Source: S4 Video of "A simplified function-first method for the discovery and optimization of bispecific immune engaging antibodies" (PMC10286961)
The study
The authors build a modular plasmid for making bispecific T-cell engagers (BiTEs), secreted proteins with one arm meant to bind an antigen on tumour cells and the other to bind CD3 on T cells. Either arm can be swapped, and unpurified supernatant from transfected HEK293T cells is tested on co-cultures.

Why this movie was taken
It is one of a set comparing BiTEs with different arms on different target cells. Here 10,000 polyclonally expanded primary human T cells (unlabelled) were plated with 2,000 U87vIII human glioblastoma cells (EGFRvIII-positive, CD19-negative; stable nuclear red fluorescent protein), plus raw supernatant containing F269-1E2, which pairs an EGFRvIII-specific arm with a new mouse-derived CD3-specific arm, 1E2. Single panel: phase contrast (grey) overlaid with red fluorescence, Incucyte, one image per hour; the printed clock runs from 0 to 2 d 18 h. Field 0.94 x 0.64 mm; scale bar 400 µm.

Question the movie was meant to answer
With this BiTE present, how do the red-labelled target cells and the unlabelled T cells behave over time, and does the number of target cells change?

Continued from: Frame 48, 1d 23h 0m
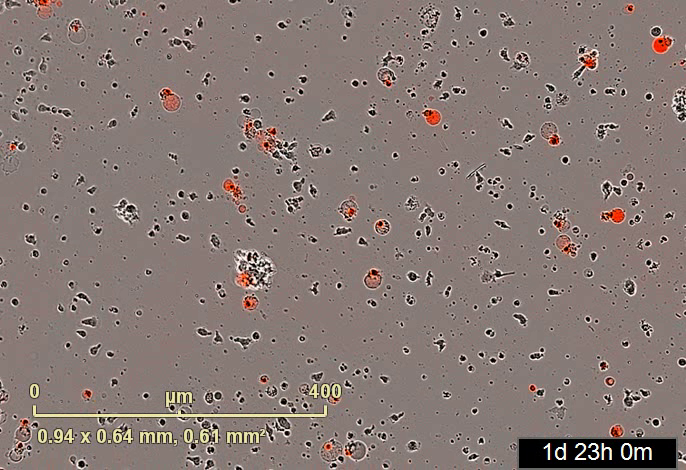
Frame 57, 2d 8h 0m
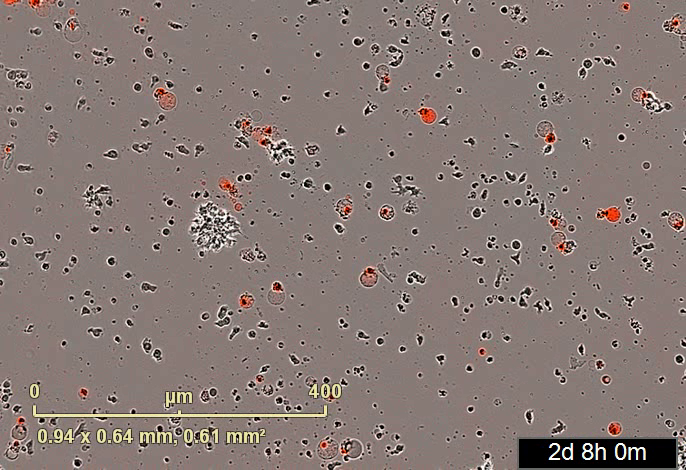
With no spread glioblastoma cell in view, the T cells keep hauling and exchanging corpses while their mid-field cluster grows. That cluster shuttled back and forth, roughly 50 to 80 µm at a time, and carried its red remnant and pale ghost until 2d 2h. By 2d 3h the pair lay free and then barely moved, yet the cluster wandered on without visible red cargo and had enlarged by roughly a third by 2d 8h. Adhesion among activated T cells, probably integrin-based, can therefore hold the group without a corpse. Recruitment, or division hidden inside, could enlarge it.

At upper right, the swollen corpse under T cells showed its balloon again at 2d 0h and was then towed about 50 µm each hour to 2d 3h without bursting. A large cluster reached the brightest corpse nearby at 2d 0h; an hour later both were gone, so the T cells probably carried it out of view. Smaller groups also come and go: T cells gathered on the left-hand corpse chain at 2d 4h and left by 2d 6h, while those flanking the corpses above it packed into a rosette by 2d 8h.

Unlabelled cells now cover about a quarter more of the field than at 1d 0h, a first hint that T-cell numbers are rising, though clustering makes counting uncertain.

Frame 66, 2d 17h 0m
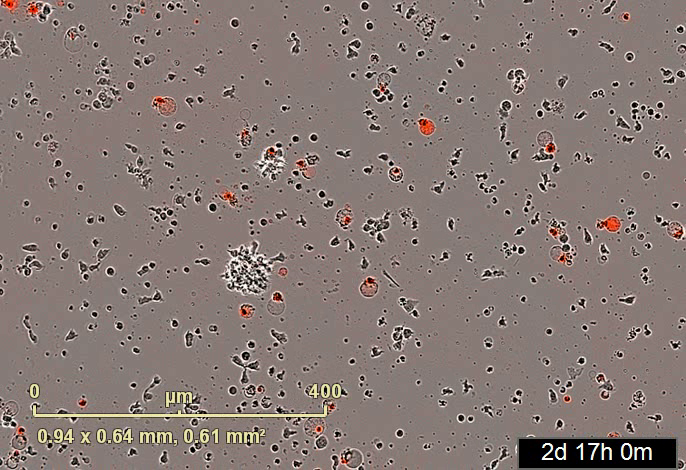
With no spread glioblastoma cell visible, the T cells are still handling remains rather than killing, and they now pull clumps of corpses apart while their own number climbs. The rosette beside the corpses above the left-hand chain had enveloped them by 2d 10h. One corpse with a pale ghost then came away, and by 2d 17h the smaller cluster held one red remnant while other pieces lay either side. T-cell traction probably overcame weak adhesion between the corpses.

The large mid-field cluster moved up to the left-hand chain, covered its lower end by 2d 14h, then moved off. A small red body from the chain went about 80 µm with it between 2d 15h and 2d 17h, while the larger chain remnant stayed; the remnant and ghost it had dropped earlier never moved.

At upper right, T cells massed around red bodies by 2d 11h, but by 2d 14h only a loose group without visible red remained; carriage away or breakdown would explain this.

The T-cell count now appears to be rising: unlabelled cells cover close to half as much area again as at 1d 0h and separate dark bodies are more numerous, which division would explain, with arrival from outside the field as an alternative. The corpses have meanwhile thinned and dimmed.

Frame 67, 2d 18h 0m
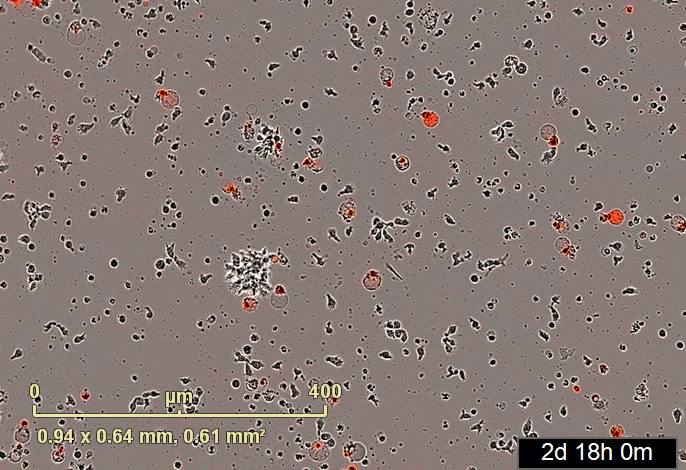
The T cells end the movie still crawling over corpses, with no spread glioblastoma cell left to kill. Against neighbouring corpses, which shifted together with the field, the large cluster moved only about 15 µm, yet its edge now touches the granular corpse below it, and its small red body has been drawn back against it. In the smaller cluster, the red remnant barely moved while T cells passed from below it to its far side and reached the adjoining fragment. This supports the idea that T cells climb past their cargo as well as haul it. A loose mid-field group has splayed into elongated cells, as motile T cells would.

Red signal covers little more than a quarter of its starting area, all of it in rounded or fragmented bodies, so it fell long after the targets themselves were lost. The loss of essentially all spread targets was largely complete by about 1d 12h. In the study's companion wells with CD19-specific BiTEs, targets stay spread and roughly double by this time, so the loss here fits killing that needs the EGFRvIII arm. Unlabelled cells cover about half as much area again as at 1d 0h, whereas they stay nearly level with CD19-1E2, so activated T cells have probably also multiplied.

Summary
T cells and EGFRvIII-positive glioblastoma cells share the dish with F269-1E2, designed to bridge EGFRvIII to CD3 so that T cells kill whatever their own receptors recognise. At 0 h about forty targets, mostly attached, lay among dispersed T cells; a few already looked unhealthy. Possible early deaths appeared by 2–3 h, and by 5–7 h spread targets were blebbing and fragmenting beside T cells, often within an hour. Losses continued singly: about half the targets spread at 10 h were gone from view by 16 h, and only two or three remained at 21 h. One divided at about 1d 2h, but neither daughter was still spread by 1d 6h. The last clearly spread target was lost between 1d 6h and 1d 12h. Lytic granule delivery followed by apoptosis probably explains this pattern; many corpses then ballooned, suggesting secondary necrosis. From 19 h, T cells formed mobile clusters that gathered, hauled and released corpses until 2d 18h, and in the last day the T-cell population itself appeared to grow.

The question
The T cells contact targets, then cluster and roam among corpses, while the glioblastoma cells round, bleb and fragment. Living targets fall from roughly forty to none clearly spread: compare 0 h, 7 h, 21 h and 1d 18h. A few compact labelled bodies could still be alive, and some targets left the field. The reporter outlasts the cells: about two-thirds of the starting red area remained at 1d 12h and little more than a quarter at the end. Companion movies of the same targets supply the comparison. With CD19-1E2 or CD19-OKT3, whose tumour arms find no antigen here, targets stay spread and roughly double (about 22 to 40 and 33 to 60 labelled bodies); with F269-OKT3 they are lost. Killing therefore needs the EGFRvIII arm, and this movie shows that 1E2 can trigger it. Each is one field with different starting numbers, and wells without T cells were not seen here. Unlabelled cells cover about half as much area again at the end as at 1d 0h, but stay nearly level with CD19-1E2 over that time, so late T-cell expansion is likely; division itself was not resolved.

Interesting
1. T-cell clusters haul, exchange and drop corpses (19 h onward), and some roam without a visible one. Residual BiTE could provide grip, and LFA-1/ICAM-1 cohesion, as in clusters of activated mouse T cells (PMC6143661). Comparable large clusters are absent with CD19-1E2, so target recognition probably drives them. Movement is clear; mechanism is speculative. Label BiTE and T cells, then block LFA-1/ICAM-1 or add competing soluble EGFRvIII.

2. Several contacted targets rounded and respread, and one late survivor divided before its daughters were apparently lost. This could mean sublethal hits, which in melanoma cells can be repaired within about an hour and sum to death when repeated (PMC8410835), or missed encounters rather than stable resistance. Confidence is moderate for recovery, low for the cause. Track individual targets with calcium, nuclear-leakage and caspase reporters, and measure EGFRvIII on late survivors.

3. Corpses swell and lose reporter slowly and unevenly over more than a day. Poor clearance, expected without added phagocytes, and differing membrane integrity could explain this. Persistence is clear; secondary necrosis is probable. Add annexin V and a membrane-impermeant DNA dye, then test whether macrophages clear corpses and alter T-cell clustering.

